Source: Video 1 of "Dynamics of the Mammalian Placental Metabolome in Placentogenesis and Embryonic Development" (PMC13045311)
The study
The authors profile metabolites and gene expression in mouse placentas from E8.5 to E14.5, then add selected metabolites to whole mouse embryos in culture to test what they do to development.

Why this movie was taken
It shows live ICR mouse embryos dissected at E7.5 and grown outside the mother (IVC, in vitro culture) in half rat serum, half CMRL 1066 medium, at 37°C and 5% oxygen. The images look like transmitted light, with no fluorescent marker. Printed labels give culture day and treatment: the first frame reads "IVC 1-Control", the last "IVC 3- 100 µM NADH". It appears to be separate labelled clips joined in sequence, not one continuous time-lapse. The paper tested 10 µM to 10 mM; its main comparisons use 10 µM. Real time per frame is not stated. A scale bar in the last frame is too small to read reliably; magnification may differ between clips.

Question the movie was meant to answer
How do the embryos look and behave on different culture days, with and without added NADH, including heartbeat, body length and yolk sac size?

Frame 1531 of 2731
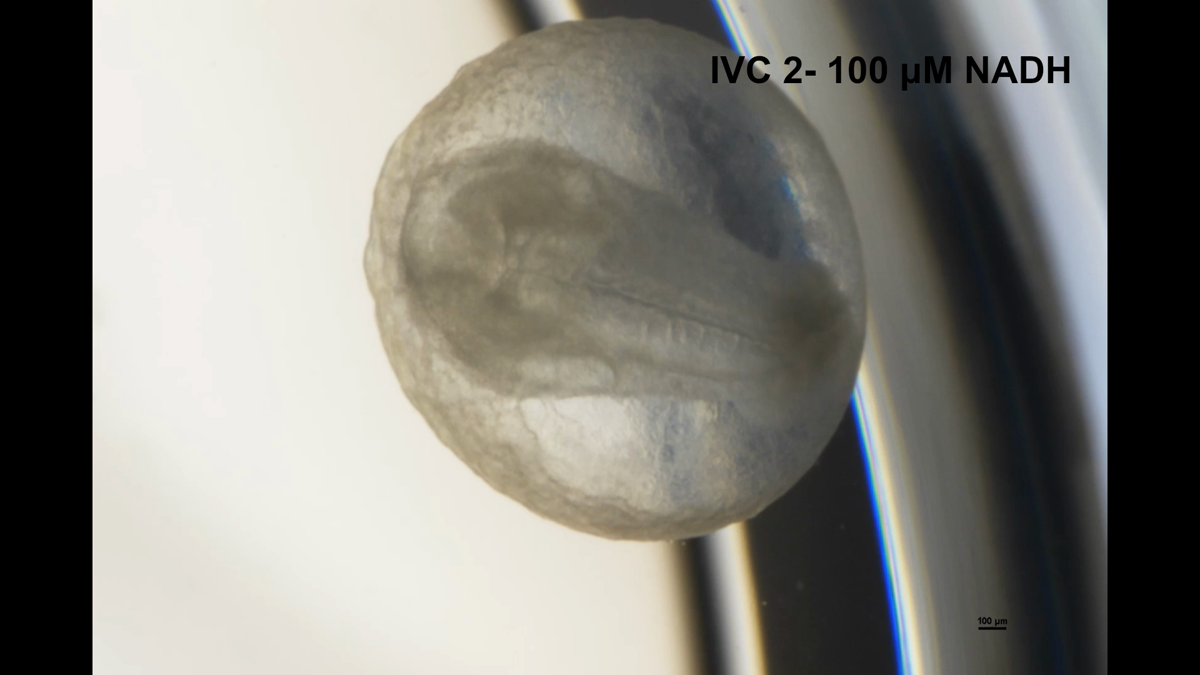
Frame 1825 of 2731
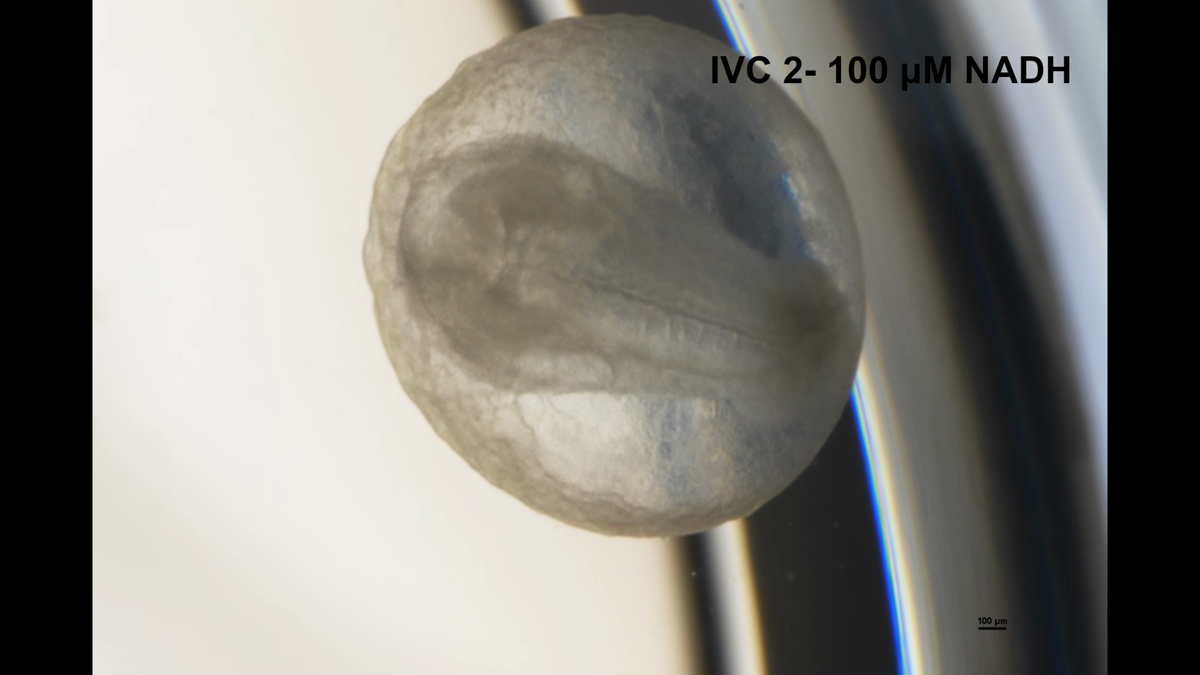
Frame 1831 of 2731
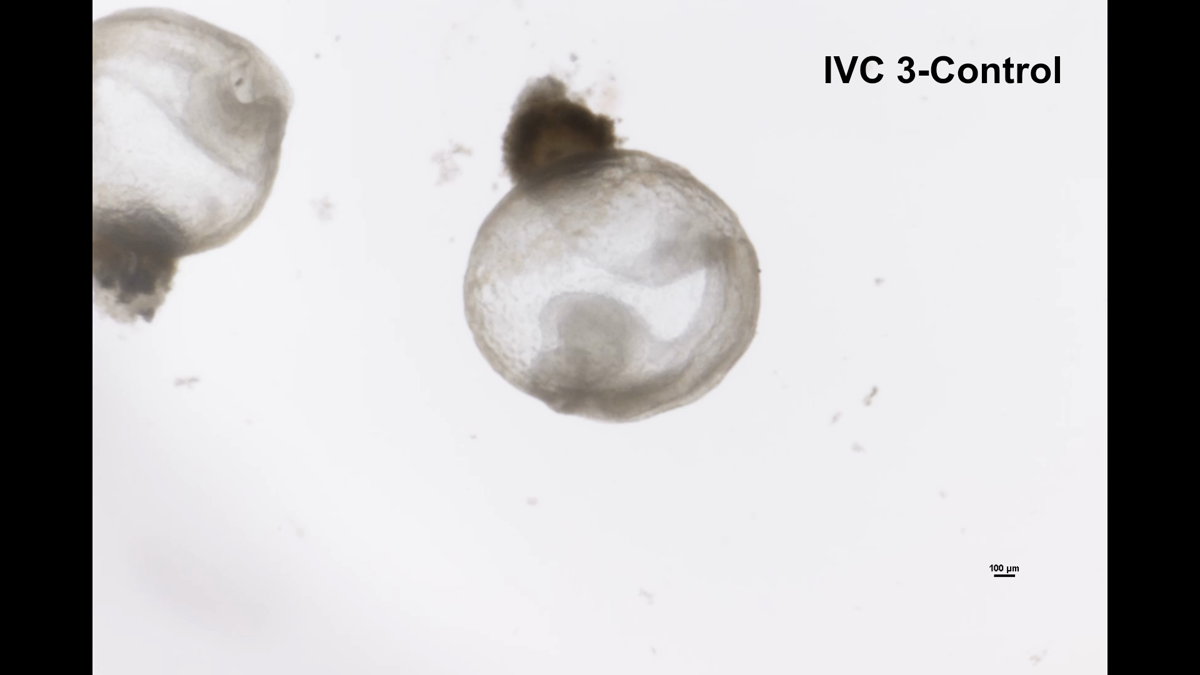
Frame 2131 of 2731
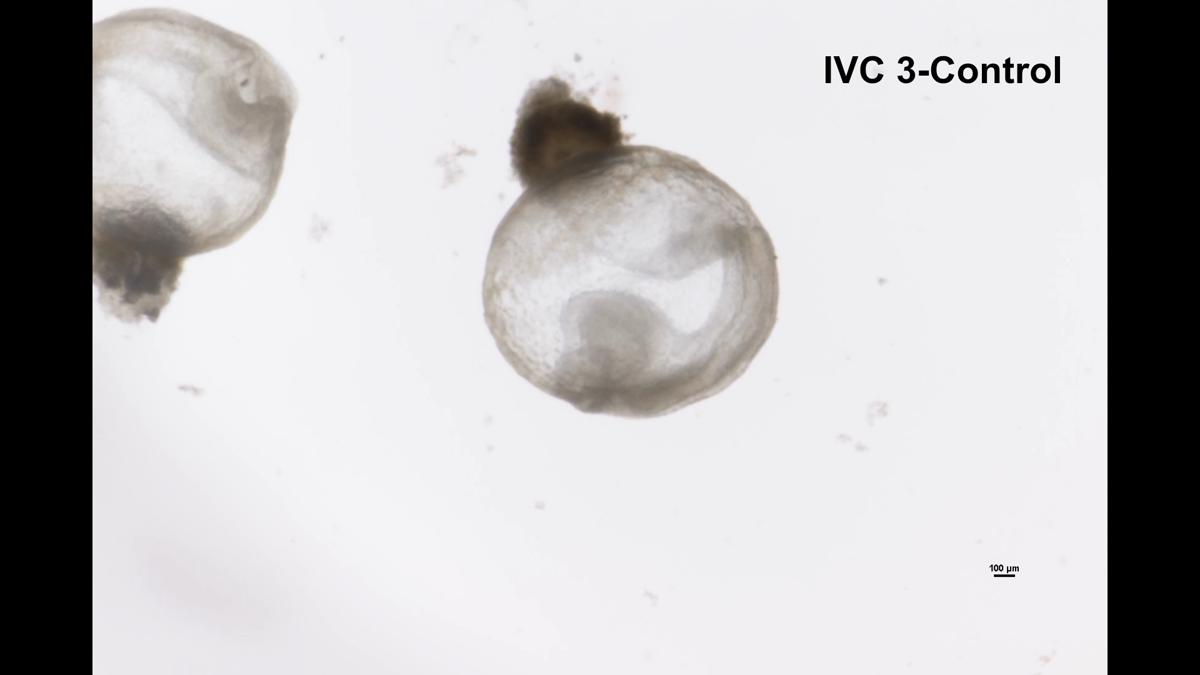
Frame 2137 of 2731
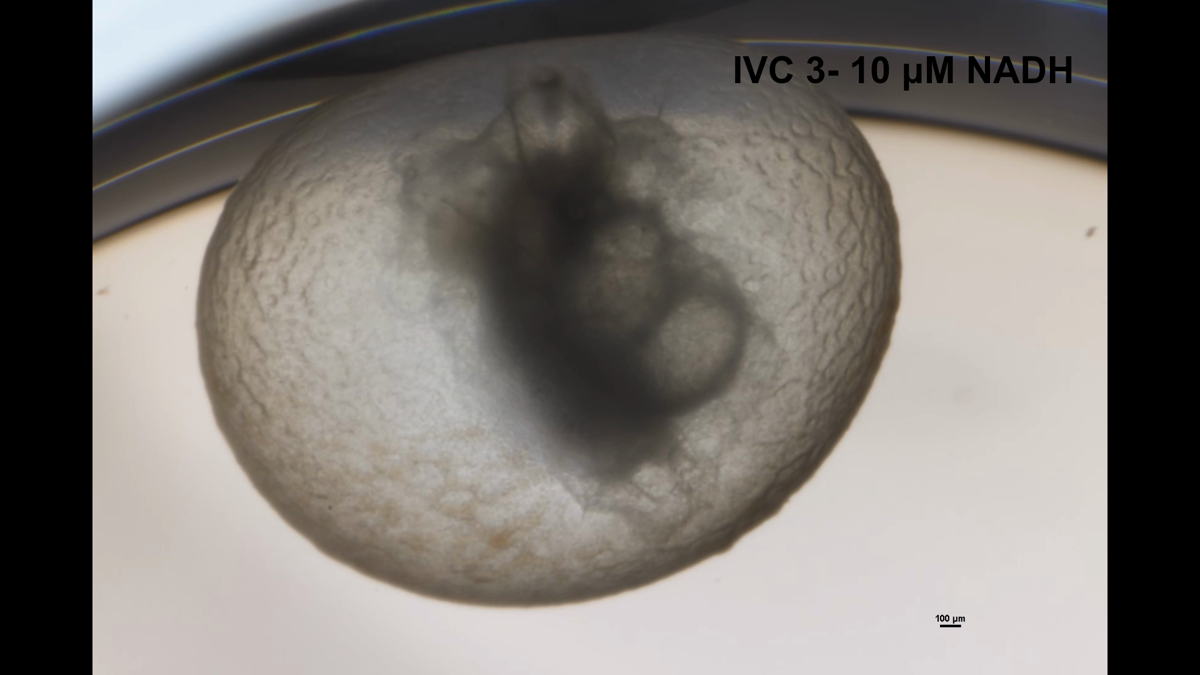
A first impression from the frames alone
Both embryos in the day-3 control clip look like early, unturned conceptuses, so the day-3 comparison may not be stage-matched. Seen: the complete embryo has a head lobe, an open trunk curve and a large ectoplacental cone on a sac about 1.3–1.4 mm wide. That is smaller than the measured day-1 sacs (about 1.8 and 2.1 mm) and the day-2 control. The cropped neighbour also has a simple sac, an amnion-like line and a prominent ectoplacental cone, so the appearance is not confined to one outlier. Established: normal embryos turn at around E8.5–9 and their sacs enlarge. Inference: the dish may hold arrested or late-starting embryos, or the clip's label or calibration may be wrong. If unrepresentative, it would exaggerate the apparent NADH benefit on sac size. True arrest of every day-3 control would instead imply that the basal medium fails after day 1 and NADH rescues it.

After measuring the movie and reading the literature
Filmed day-3 control embryo is unusually small
The one complete mouse embryo shown as the untreated day-3 example is alive, but its yolk sac is smaller than every untreated day-3 embryo in the four sac-size graphs we checked, so this clip should not be used to judge what NADH does.

First, what could not be tested: there is no metadata, calibration record, somite count or repeat imaging, so why this embryo is small is unknown. The claim covers one complete conceptus in one clip.

What the first reader saw is real. The conceptus labelled 'IVC 3-Control' has a head lobe, an open, dorsally concave trunk and a large ectoplacental cone. Its sac, about 1.35-1.44 mm, is the smallest of the 9 clips. The neighbour is cropped and cannot be staged. The complete embryo is alive: its heart region pulses every 30 frames once drift is removed. Hearts can beat even in moribund cultured embryos (PMC10435082).

The paper's own data show the clip is atypical. Its sac is below every plotted day-3 control in 4 of 4 sac graphs (Fig. 4g, j, m, p). In Fig. 4g the control mean is 3139 µm and the NADH mean is significantly smaller, 2878 µm. The movie's small-control, large-NADH contrast therefore runs opposite to that result. The idea that all controls arrest and NADH rescues them fails. The paper claims longer bodies, not larger sacs, for NADH.

Some measurements count against a simple 'day-1 embryo' reading. Body length, 1.45-1.75 mm by rough tracing, is near published day-3 controls. Control sacs differ widely between experiments, with a mean of only 1.89 mm in the glutamate cohort, so the gap is smaller there. A scale-bar error is possible: what appears to be the same day-1 embryo differs between movie (assumed scale) and figure. The bar-free body-to-sac ratio resembles day 1 (1.30 against 1.31-1.35), but it depends on tracing and is not decisive.

The unturned look is not special. Outlined day-2 and day-3 embryos in Fig. 4d/e are U-shaped in 8 of 8 panels, both arms. Disturbed turning is a known sign of suboptimal culture. The stage-matching worry about turning thus concerns the culture as illustrated, not this clip alone.

I favour a real day-3 clip of a poorly expanded conceptus (about 55%): its bar length matches the day-3 clips, its sac texture is nearer days 2-3, with overlap, and only about 30% of controls survive to day 3. A label or cohort mix-up (about 28%) or wrong bar (about 14%) remains open. This is a caution about an illustrative clip, not new biology.

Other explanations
1. Wrong label, late start, or a different experiment (about 28%). For: sac size equals the published day-1 control (about 1.5 mm, Fig. 4g; about 1.2 mm, 4p) and proportions are day-1-like. Against: bar length and sac texture go with later clips.
2. Wrong scale bar (about 14%). For: what appears to be the same day-1 control embryo is about 1.6 mm at the assumed movie scale and 2.2 mm by the Fig. 4d bar, so calibration is not secure. An error of only about 1.2-1.5 fold would reach the 4p, 4m or 4j controls. Against: reaching Fig. 4g needs about 2-fold, and the bar-free ratio is unlike Fig. 4d day-3 control. But that ratio is not decisive: published Glu-cohort day-3 controls have a mean length/sac ratio of about 0.98 (1850/1888 µm), near day 1 in Fig. 4 (about 1.04).
3. Every day-3 control arrests and NADH rescues it (under 3%). Against: Fig. 4g control sacs grow from about 1.5 to 2.2 to 3.1 mm, and NADH sacs are smaller on day 3.
Compatible with all: the unturned form is not special to this clip; the outlined day-2/3 embryos in Fig. 4d/e are U-shaped in 8 of 8 panels, both arms.

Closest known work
Nearest opened: PMC10435082, a guide to scoring cultured mouse embryos. Same: turning is frequently disturbed by poor culture, a severely growth-retarded unturned embryo is shown, and hearts can beat in moribund embryos. Differs: E8.5 start, 24 h, no NADH. Left as new: only that this paper's illustrative day-3 control clip is atypical for its own data.
PMC9439721 (opened): continued static culture was detrimental for synthetic embryos; differs: stem-cell models.
Abstract only: PMC6778057 (rat-serum replacement); PMC11884786 (yolk-sac NAD metabolism), related topic, not this observation.

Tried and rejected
Dead embryo: rejected for the complete conceptus only (1 of 2). First pulse analysis saw only drift; registering on the embryo fixed it. Beats per minute not claimed because frame time is unknown. Neighbour arrest or death: undecidable. Turning in the other day-2/3 clips: views end-on or blurred, not scored. My first claim that the arc/sac ratio excludes a bar error was too strong and is withdrawn: it depends on tracing end points (0.96-1.30 for the same embryo), overlaps Fig. 4d day-3 NADH, and the Glu cohort has similar mean proportions on day 3. NADH rescue: contradicted by Fig. 4g. Literature searches on E7.5 static culture and turning found no closer open paper.

